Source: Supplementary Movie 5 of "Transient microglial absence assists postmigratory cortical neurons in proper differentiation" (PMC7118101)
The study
The authors film microglia, the resident macrophages of the brain, in the developing mouse cerebral wall, in cultured slices and in utero. They test what controls where these cells are positioned and whether microglia affect the differentiation of young cortical neurons.

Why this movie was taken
It follows microglia that start in the inner region of the wall (intermediate and subventricular zones), alongside separate films of cells starting in the outer region (cortical plate). It shows a coronal forebrain slice from an embryonic day 14 CX3CR1-GFP mouse, cultured in collagen gel, with no drug treatment described. Green is CX3CR1-GFP, which labels microglia and perivascular macrophages; the grey background appears to be transmitted light. Pink arrowheads mark microglial cell bodies. There is one panel; the apical (ventricular) and basal (meningeal) sides are not labelled in the frames. One image every 5 min for 8 h; printed clock 00:00 to 08:00 (h:min). Scale bar 50 µm.

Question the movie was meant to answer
Do microglia that start in the inner region change position over 8 h, and if so, in which direction and how far?

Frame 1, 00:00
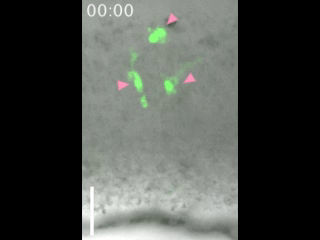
Microglia are the brain's resident macrophages. They come from yolk-sac progenitors and colonise the mouse forebrain several days before this stage. At embryonic day 14 they share the cortical wall with dividing progenitors near the ventricle, young neurons migrating outward through the intermediate zone, and the cortical plate forming beneath the meninges. Embryonic microglia are generally motile, pushing actin-driven processes ahead and pulling the soma after them. Earlier work showed that CXCL12 from subventricular progenitors can attract them, so position probably reflects local cues. This film asks whether cells starting in the inner wall stay, wander or travel toward one surface.

Three CX3CR1-GFP cells are marked, their somata roughly 140-200 µm from the nearest tissue edge. That edge is probably the ventricular surface, which would fit the subventricular/intermediate zone, but the frame does not label it. The cells are immature in form, without the fine branching of adult microglia. The one farthest from the edge is compact and two-lobed. One of the nearer pair is stretched roughly perpendicular to the edge, with GFP-positive segments at both ends that are probably its processes. Its neighbour extends a faint, long process obliquely away from the edge. These shapes suit cells able to migrate or survey, but one frame cannot reveal motion or direction.

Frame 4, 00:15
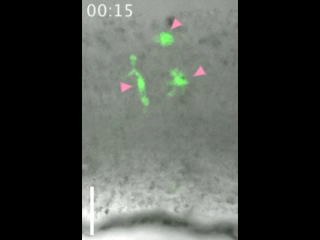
The three microglia are remodelling within minutes, but only one clearly carries its soma to a new place. That cell's soma advances about 12 µm along the line of its long oblique process, mostly sideways and only some 5 µm away from the presumed ventricular edge, while the process shortens and is gone by 00:15. It now has several short projections, including one pointing back toward the edge. This sequence suits a leading process that grips the tissue while actomyosin contraction pulls the soma forward, followed by renewed probing, though neither grip nor force is visible here.

The elongated neighbour surveys almost in place. Its soma shifts only a few micrometres while a side twig appears and vanishes and its outer end forks. The segment nearest the edge now joins the soma, supporting the earlier reading that it is a process.

The farthest cell goes from two lobes to one rounded body, mainly by losing the lobe on one side. Cytoplasm probably flowed into the remaining lobe, but two overlapping cells, one leaving focus, could look similar. Fifteen minutes is too short to establish a shared direction.

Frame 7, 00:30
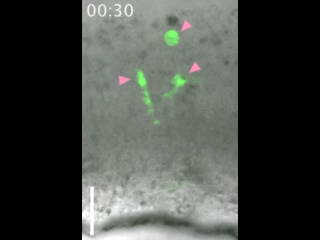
The two nearer microglia now shift their probing toward the presumed ventricular edge, but their somata do not follow. The elongated cell draws in its forked outer process and lengthens the opposite one, whose tip reaches about 12-15 µm closer to the edge, while its soma moves only about 5 µm the other way. Its neighbour, which had advanced earlier, stops: outer projections withdraw and an oblique process grows back edgeward. Actin-driven extension at one pole with retraction at the other probably underlies this, and process direction alone is evidently a poor predictor of soma travel over minutes.

The farthest cell briefly pushes out a lobe on its edgeward side, reabsorbs it within 5-10 minutes and becomes a smooth sphere about 16 µm across, shifted some 6 µm mostly parallel to the edge. Lobes appearing on different sides favour one cell with bleb-like, amoeboid protrusions over two overlapping cells. Rounding could also precede mitosis, since embryonic microglia proliferate, but no division is visible.

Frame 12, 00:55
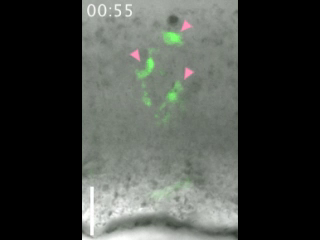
The two nearer microglia now move in opposite directions, so no shared direction has emerged. The elongated cell repolarises away from the presumed ventricular edge. Fine projections radiate from its soma at 00:45, one oblique process dominates at 00:50, and by 00:55 the soma has jumped about 12 µm along it (17-18 µm since 00:30). Its old edgeward process thins into beads and is left behind, probably losing adhesion as actomyosin contraction drives the soma forward.

Its neighbour glides more steadily, about 18 µm edgeward along the process it had regrown by 00:30, and extends new branches ahead. Process direction therefore can predict soma travel, once one process wins.

The farthest cell stays put, becoming spindle-shaped, round and angular by turns. Such quick reshaping makes mitotic rounding unlikely. Near the edge, a faint, elongated GFP-positive structure about 45 µm long has emerged, possibly a fourth microglia extending there or entering focus.

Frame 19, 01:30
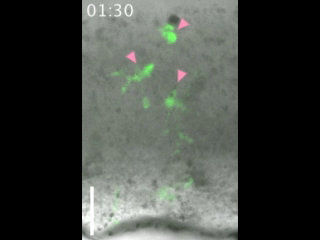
All three microglia now mostly probe rather than travel: each soma shifts only about 4-6 µm. The cell nearest the presumed ventricular edge withdraws its first edgeward branches by 01:10, then extends a thin, forked process whose tips lie about 50 µm ahead of the soma by 01:30. Fast actin- and microtubule-supported outgrowth probably sets up this polarity, but the soma has not yet committed to it.

The neighbour that had jumped outward stops and repolarises sideways and edgeward, growing a stout process that forks. The beaded link to its old process disappears by 01:10, leaving a GFP-positive bulb in place, either a shed fragment or still joined by an invisibly thin tether.

The farthest cell holds a lobe against a dark round body about 10 µm across. Microglia engulf dying cells, so this could be phagocytic contact, but no uptake is visible. Near the edge, the fourth structure becomes more compact and another faint process-like one appears.

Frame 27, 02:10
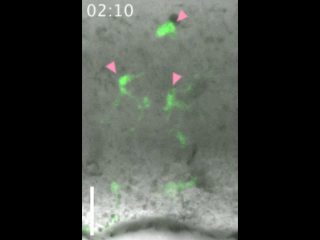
The elongated microglia now commits to the stout process it had been growing, and its soma moves in a jump rather than a glide. The process lengthens and a swelling forms at its base by 01:45; five minutes later the soma occupies that spot, about 14 µm away, leaving a thin trailing process. Net travel since 01:30 is about 28 µm, mostly parallel to the presumed ventricular edge, with some 12 µm toward it. Migrating cortical interneurons also swell ahead of a nuclear jump; actomyosin squeezing the nucleus forward probably works similarly here. By 02:10 the leading process has given way to thin branches, one reaching toward the bulb left behind. The bulb itself stretches at 02:05, so it may be living and still connected rather than shed.

Its neighbour keeps its soma still despite its long edgeward process, which reaches slightly farther at 02:05 and then recoils. It also grows an opposing process about 40-50 µm outward, which probably weakens its edgeward polarity. The farthest cell stays beside the dark body, briefly extending along it at 01:45, with no visible uptake.

Near the edge, the second faint structure becomes a clear GFP-positive cell, also unmarked. From 01:35-01:40 its stalk reaches the surface and branches along it, and a compact, probable cell body gathers at the stalk's outer end by 02:00. It is probably anchoring to or sampling that surface, although entry into focus could contribute.

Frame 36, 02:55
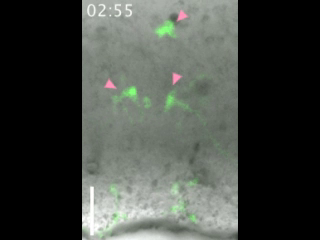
The two nearer microglia again show that commitment to one process decides when a soma moves. By 02:20 the previously jumping cell has three arms, its soma at their junction. Five minutes later the soma fills the arm leading to the bulb left behind, and the stout side arm has withdrawn. It moves about 15 µm, some 12 µm of it edgeward, then stops by 02:25 and probes backward. The bulb, now seemingly in contact, briefly extends its own edgeward process, which weakens the shed-fragment reading.

Its neighbour scans without travelling. It drops its swollen process tip, sends out a beaded edgeward process about 55 µm long at 02:30 and loses it by 02:40, while an oblique one reaches about 80 µm. Thin processes like these probably sample cues rather than transmit enough traction to move the soma.

The farthest cell stays beside the dark body. Near the edge, the fourth structure branches and shifts GFP-positive material 20-40 µm edgeward, supporting a live, unmarked microglia.

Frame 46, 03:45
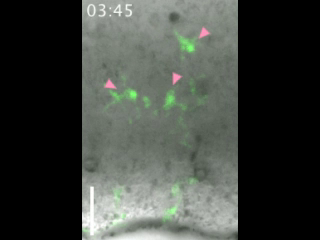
The farthest microglia finally travels, and it leaves the dark body behind. It rounds up beside that body by 03:05, sends a faint projection edgeward and sideways at 03:10, then stretches into a chain of lobes. The brightest cytoplasm gathers in the leading lobe while a tapering tail still points back. By 03:45 the cell has moved about 25-30 µm obliquely, some 15-20 µm of it toward the presumed ventricular edge. The waist at 03:35 probably reflects a bulky nucleus or cytoplasm squeezing forward; the lobes rejoin, so it is not division. The dark body remains intact, weakening the phagocytosis idea.

The two nearer somata stay within a few micrometres while their processes turn over. The bulb briefly joins its neighbour's soma at 03:20, favouring a living connection. The other cell's 80 µm process vanishes between 03:10 and 03:20, and a beaded one appears more directly edgeward by 03:45.

Near the edge, the unmarked microglia gathers into a compact body with an outward tail and touches the surface at 03:30, probably sampling it.

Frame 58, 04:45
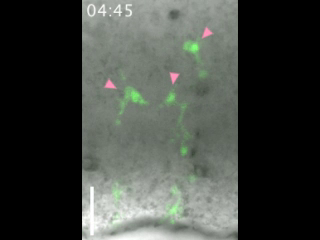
All three marked microglia spend this hour probing, mostly edgeward, without carrying their somata more than about 5 µm. The cell nearest the presumed ventricular edge maintains the beaded edgeward process seen at 03:45 but keeps remodelling its tip, which recoils from about 60 to 45 µm from the soma by 04:15, regrows to nearly 70 µm by 04:35, then shortens again to a bright swelling. Its soma looks smaller by 04:45, so cytoplasm may be flowing into the process, possibly preparing a move; a focus shift could look similar.

Its neighbour joins the bulb at 04:05, parts from it, then absorbs it into a tapering arm by 04:45, strongly favouring a living extension over a shed fragment. It also replaces its side process with an edgeward one.

The farthest cell loses its trailing tail by 04:05, ending its move, and from 04:15 sustains a new edgeward process. The unmarked microglia touches the surface again at 04:05, then recoils, consistent with repeated sampling.

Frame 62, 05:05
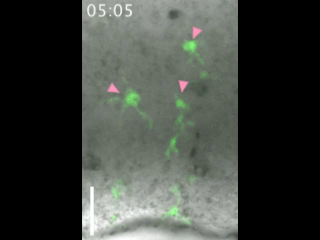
The microglia nearest the presumed ventricular edge turns its long probing into travel. Its soma narrows by 04:55 while GFP-positive material gathers in the edgeward process, then shifts about 8 µm between 05:00 and 05:05, bringing the total to roughly 12 µm, half of it edgeward. This supports the earlier idea that cytoplasm was moving into the process before a move; actomyosin probably then draws the soma after it. The old tip swelling disappears and an adjacent branch brightens and forks, so the front is rebuilt rather than simply extended.

Its neighbour resets its polarity almost in place: both arms withdraw as it rounds up by 04:55, then a thin oblique process grows about 35 µm edgeward and another sideways.

The farthest cell's process fades, then regrows forked. The GFP-positive bulb beyond it stays put, either left behind or thinly tethered. The unmarked microglia swaps its foot from one side to the other along the surface, consistent with local sampling.

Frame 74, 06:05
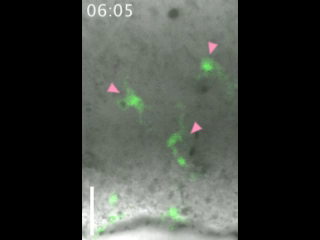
Two of the three marked microglia now travel toward the presumed ventricular edge, the clearest shared direction so far. The cell nearest the edge moves about 20 µm by 05:15 and a few more by 05:25, pauses, then shifts again by 06:05, for roughly 37 µm in total. It trails a thin tail and rebuilds its forked front during the pause, as expected if fresh adhesion must form before actomyosin pulls the soma again.

The farthest cell stretches out by 05:35 and merges with the bulb's position, favouring a living tether over a shed fragment. It spreads, then compacts by 06:05 about 27 µm away, some 20 µm of that edgeward.

Their neighbour probably builds a phagocytic cup. At 05:10 it opens two arms around a patch of tissue, and by 05:15 they close into a GFP-positive ring about 12 µm across. The enclosed patch, at first about as bright as its surroundings, becomes a dark body by 05:30-05:40. Arms closing on a target fit engulfment better than a vacuole arising inside the cell, though a macropinosome could look similar and no digestion is visible. Its soma barely moves, but it had been nearly still for over two hours already, so engulfment need not be the reason.

The first unmarked microglia draws in its outward tail by about 05:40 and gathers beside the surface, completing a move of about 25 µm.

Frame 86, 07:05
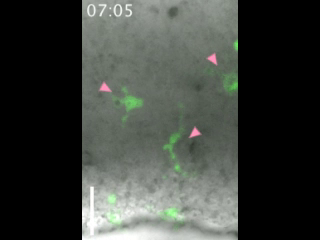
The shared edgeward movement does not persist: only the farthest microglia travels this hour, obliquely and mostly parallel to the presumed ventricular edge. It wavers until 06:25, sends a bulb ahead by 06:45, and its bright body surges edgeward by 06:55 before partly recoiling into a rounded form. The net shift is about 30 µm, some 20 µm of it edgeward, which brings the cell to the border of the field. A thin tail still points back, consistent with front-led pulling followed by incomplete rear detachment. Another GFP-positive cell enters beside it from 06:45.

The cell nearest the edge keeps its soma in place despite a beaded edgeward process about 40 µm long. The bright swelling there disperses and re-forms, so cytoplasm moving forward does not always commit the soma.

The ring-bearing cell also stays and keeps hold of the dark body. The GFP rim dims from 06:35 but does not clearly open, and the body's distance from the soma centre grows from about 10 to 15 µm by 07:05. The cell is probably carrying an enclosed body outward on a process, or its rim is thinning around a target gripped from outside. Either way the contact outlasts an hour and a half, longer than a passing touch, and digestion is still not visible.

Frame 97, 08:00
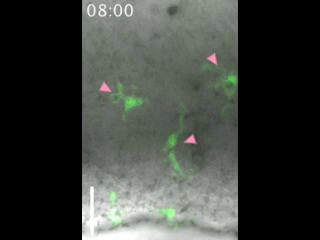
The inner-wall microglia end the film mostly surveying. The cell nearest the presumed ventricular edge gathers its angled soma into a spindle by 07:30, shifting only 1-2 µm. Its leading process thickens into a stout rod while the trailing one persists, probably holding the soma between opposing adhesions.

The farthest cell stops at the border of the field. From 07:15 its GFP surrounds a dark centre about 6-7 µm across, still present at 08:00. Soluble GFP normally fills the nucleus, so this is probably a phagosome or large vacuole, though digestion is not visible. It extends a bulb edgeward around 07:40, then withdraws it. Its neighbour's soma stays put, and the GFP rim still surrounds the dark body about 15-17 µm from the soma, distinct at 07:20 and again at 08:00. The body has been held for nearly three hours, which fits engulfment or firm capture, but it has not visibly shrunk or disappeared.

Over 8 h, all three somata end closer to that edge, now roughly 85, 125 and 155 µm away. They got there unevenly, through bursts, reversals and long pauses, suggesting a biased search; three cells cannot identify the cue.

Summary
Embryonic microglia search the cortical wall with short-lived processes and move their somata only in occasional bursts. Actin-driven extension probably selects a front before actomyosin pulls the soma forward, although neither force nor cytoskeleton was imaged. Early moves were discordant: by 00:55 the elongated cell had jumped outward while its neighbour glided toward the presumed ventricular edge. The elongated cell then reversed, travelling mostly sideways at 01:45-01:50 and edgeward by 02:25, and its soma later only crept edgeward. The farthest cell remained beside a dark body until about 03:00, then moved obliquely edgeward by 03:45 and again between 05:05 and 07:05. The third cell kept probing edgeward for hours, and its soma committed mainly between 04:55 and 06:05, then largely paused between leading and trailing processes. Two unmarked GFP-positive cells near the edge reached the surface: one spread processes along it from about 01:35, and the other shifted its body beside it by about 05:40. The elongated cell also closed a probable phagocytic cup at 05:10-05:15 and held the enclosed body to the end. Directional travel thus emerged from repeated, often abandoned polarisation.

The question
Yes for these cells, but not for the population. All three marked somata changed position and ended closer to the presumed ventricular edge. Comparing 00:00 with 08:00, the gap to the edge closed by roughly 55 µm for the cell ending nearest it, 35 µm for the farthest and 20 µm for the third. The farthest also moved about 75 µm sideways, so its course was oblique. Frames at 00:55, 02:55 and 05:05 show that travel was intermittent and sometimes reversed. The edge shifts by several micrometres and returns, and tissue landmarks drift about 10 µm the opposite way after 02:00, so bulk drift does not explain the approach. Published work describes microglia starting in the intermediate zone as tending to move apically, with CXCL12 as a regulator (PMC8732885), which supports reading this edge as ventricular. Three cells cannot establish a population bias, no cue is tested here, the edge is unlabelled, and depth movement is unseen.

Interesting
1. Long edgeward processes often formed without soma travel, as at 02:30 and 03:45. Sensing and traction may be separable, with nuclear movement needing a further commitment step. The mismatch is clear; the mechanism is a guess. Imaging a nuclear label with F-actin or myosin reporters, with and without blebbistatin, would test it.

2. One cell opened two arms at 05:10 and closed them into a ring by 05:15; the enclosed patch then darkened, and the rim still held it at 08:00. The farthest cell's GFP surrounded another dark centre from 07:15. My confidence in engulfment is moderate for the first and low for the second, since a macropinosome or vacuole could look similar and no digestion was seen. Labelling dying cells, membranes and lysosomes in three dimensions would distinguish them.

3. Two unmarked cells, one a faint trace and the other absent at 00:00, gathered at the edge and still occupied it at 08:00. They may sample surface cues or be retained there; entry into focus could explain part of their appearance. Surface contact is fairly convincing, its purpose uncertain. Deep volumetric tracking with ventricular and pial markers, followed by adhesion or chemokine blockade, would test this.

